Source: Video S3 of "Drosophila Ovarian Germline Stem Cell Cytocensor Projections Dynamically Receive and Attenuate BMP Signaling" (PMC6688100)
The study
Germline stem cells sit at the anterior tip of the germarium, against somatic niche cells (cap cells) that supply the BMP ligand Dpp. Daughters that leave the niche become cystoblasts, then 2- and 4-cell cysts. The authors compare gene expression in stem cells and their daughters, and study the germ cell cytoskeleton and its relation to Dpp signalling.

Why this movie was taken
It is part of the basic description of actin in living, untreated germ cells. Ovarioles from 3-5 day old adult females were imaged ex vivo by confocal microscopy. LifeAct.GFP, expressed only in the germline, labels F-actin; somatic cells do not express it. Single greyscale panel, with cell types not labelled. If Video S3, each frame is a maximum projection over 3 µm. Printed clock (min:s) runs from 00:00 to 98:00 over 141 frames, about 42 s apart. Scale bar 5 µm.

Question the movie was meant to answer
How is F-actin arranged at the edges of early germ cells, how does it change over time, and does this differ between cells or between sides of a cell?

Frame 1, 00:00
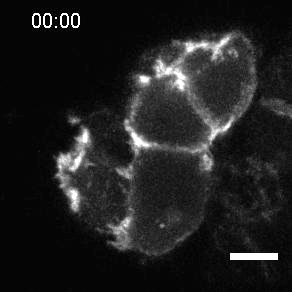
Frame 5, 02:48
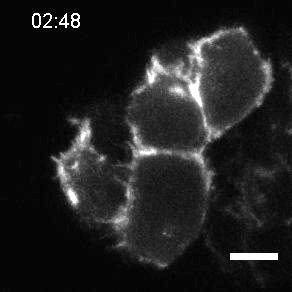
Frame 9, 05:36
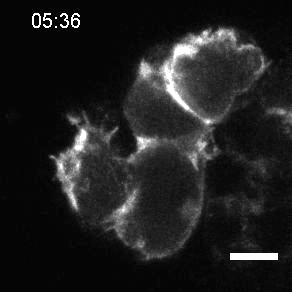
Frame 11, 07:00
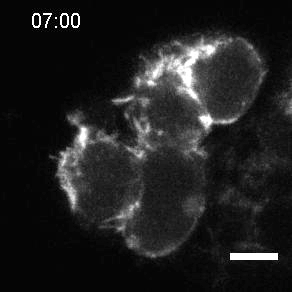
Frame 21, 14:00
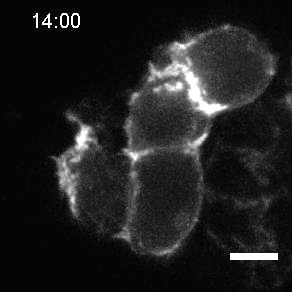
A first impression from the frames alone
The thick hooked extension is lost and re-forms at the same corner, as if the protrusion site is remembered. A thick, actin-rich, hooked or forked extension stands at one corner of the candidate stem cell from 00:00 to about 53:12. It breaks into patches and shrinks to a blunt dense tip from about 60:54 to 81:12. A hook of similar shape is back at nearly the same corner by 86:48 and lasts to 98:00. Fine spikes elsewhere on the cap change between sampled frames, so this corner outlives its own protrusion. Actin projections from ovarian stem cells into the niche are known and linked to Dpp signalling. A return to the same place after roughly 25 min would suggest a fixed guiding cue, such as a gap between cap cells, an adhesion patch or a ligand-rich site, rather than random protrusion. Ownership is uncertain, because the second optical slab shows another germ cell continuing the actin line here.

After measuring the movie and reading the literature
Vanishing actin hook probably belongs to a neighbour
An actin hook that seems to vanish and regrow on one fly ovarian stem cell is probably the niche-facing edge of a second stem cell beside it, which faded for about 20 minutes once and brightened again in the same place, so this movie is not evidence that a cell remembers where to protrude.

What cannot be tested comes first. Ownership of the hook needs the full stack, a cap cell marker and singly labelled stem cells; none is available. Everything below concerns one hook and one event.

The hook stands at the upper corner of the lower stem cell's niche-facing cap from the start until about 61:36, is missing from 63:42 to 83:18, and is then back until the end. In this slab its knob is under 40% of earlier brightness in 29 of 29 gap frames and in no others. The cap falls by 9% against the preceding period and 17% against the start, too little to explain the loss, and does not drift.

The reading as a remembered protrusion site is not supported. In mmc7, another slab of the same cells, a second germ cell lies behind an actin line that ends in a knob at this corner. In the overlay the hook runs into this line. The authors label the cell GSC2 and leave the knob outside GSC1 in Figure 2C and in all four time points of Figure S3A. In mmc7 the knob dims from about 170 to 72 and returns to 148. It is detected above an interior control in 23 of 29 gap frames, but under a stricter control in only 13 of 29. It is therefore mostly, not always, visible. Its position after the gap is about 0.1 um from that just before, and 0.2-0.3 um from the earliest frames.

Several measurements go against this account. In the main slab the hook is joined to GSC1's cap in 81 of 87 early frames, and mmc7's line is often broken at the same threshold. The slabs' crops could not be registered reliably. The slabs correlate only through the shared trough: r is 0.22 in the first 87 frames. I therefore put GSC2 ownership at 0.8.

What is seen is a fade and a return. The cause is untested: actin loss, contact loss and depth tilt all remain. mmc7 also shows the border between the two cells moving 1.3-1.8 um toward GSC2 and then partly back, which might be a shift in niche share or the same tilt. No mitotic furrow is seen, unlike mmc8.

The nearest known result is in the source paper: cytocensors and actin projections that collapse and re-form, and long-lived niche-directed ones. mmc4 shows such a collapse. What is left as new is one description of a stem cell's niche edge fading and returning in place. No independent repeat was found in the four movies opened.

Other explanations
1. GSC1 protrusion lost and re-formed at a remembered site (0.1). For: hook joined to GSC1's block in most frames; thin spike regrows from that block. Against: mmc7 knob still detected in 23 of 29 gap frames; authors exclude the knob from GSC1. A single return cannot show memory even if GSC1 owns it.
2. Depth tilt or local movement of GSC2 (0.35, within the favoured account). For: GSC2's profile in mmc7 changes at frames 98-114; its interior brightness rises from 24 to 52 and stays at 41, as overlap with another cell would give. Against: knob keeps its x-y place. Not testable without the stack.
3. True loss of actin or niche contact in GSC2 (0.4, within the favoured account). For: knob falls in both slabs with no opposite gain. Against: same two-projection limit.
4. Whole-sample drift or bleaching (0.03). For: main cap down 17% from frames 1-30. Against: mmc7 cap not down; knob falls about 70% and recovers.
5. GSC2 mitosis (0.05). For: similar duration to Video S5. Against: no enlargement or furrow seen in mmc7, while all are visible in mmc8.

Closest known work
Nearest, opened: PMC6688100 (source paper). Same cells; GSC2 and the excluded knob drawn; collapse and re-formation of projections reported. Left as new: one description of GSC2's niche edge fading and returning to within about 0.1-0.3 um over about 20 min.
PMC7941016, opened by keyword: authors' protocol; projections between cap cells, focus drift warning; no site memory in passages read.
PMC12415295, opened by keyword, no match for reform, collapse, lifetime or retract: cytonemes in dedifferentiation; differs in setting.
PMC8405445 and PMC3317903: not opened, listing only. Five searches found no paper on return of an ovarian stem cell projection to one site; this covers titles and abstracts only.

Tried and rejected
Whole-hook tip tracking locked onto the cap block when the knob faded. A fixed-box GSC2 body signal was contaminated by neighbours. The mmc4 automatic tip trace was clipped by its window. Border position against knob brightness: r = 0.36. Slab registration gave inconsistent offsets. Mean slab correlation of 0.86 is withdrawn as independent support because it falls to 0.22-0.34 outside the trough. My earlier statements that the knob never disappears, that the border shift stays, and that the cap stays within 10% are withdrawn or narrowed by a check. Tested whether mmc7 lies inside the main projection: 13% of knob-region pixels are over 40 grey levels brighter in mmc7, so probably not, although crop offset and display scaling limit this.

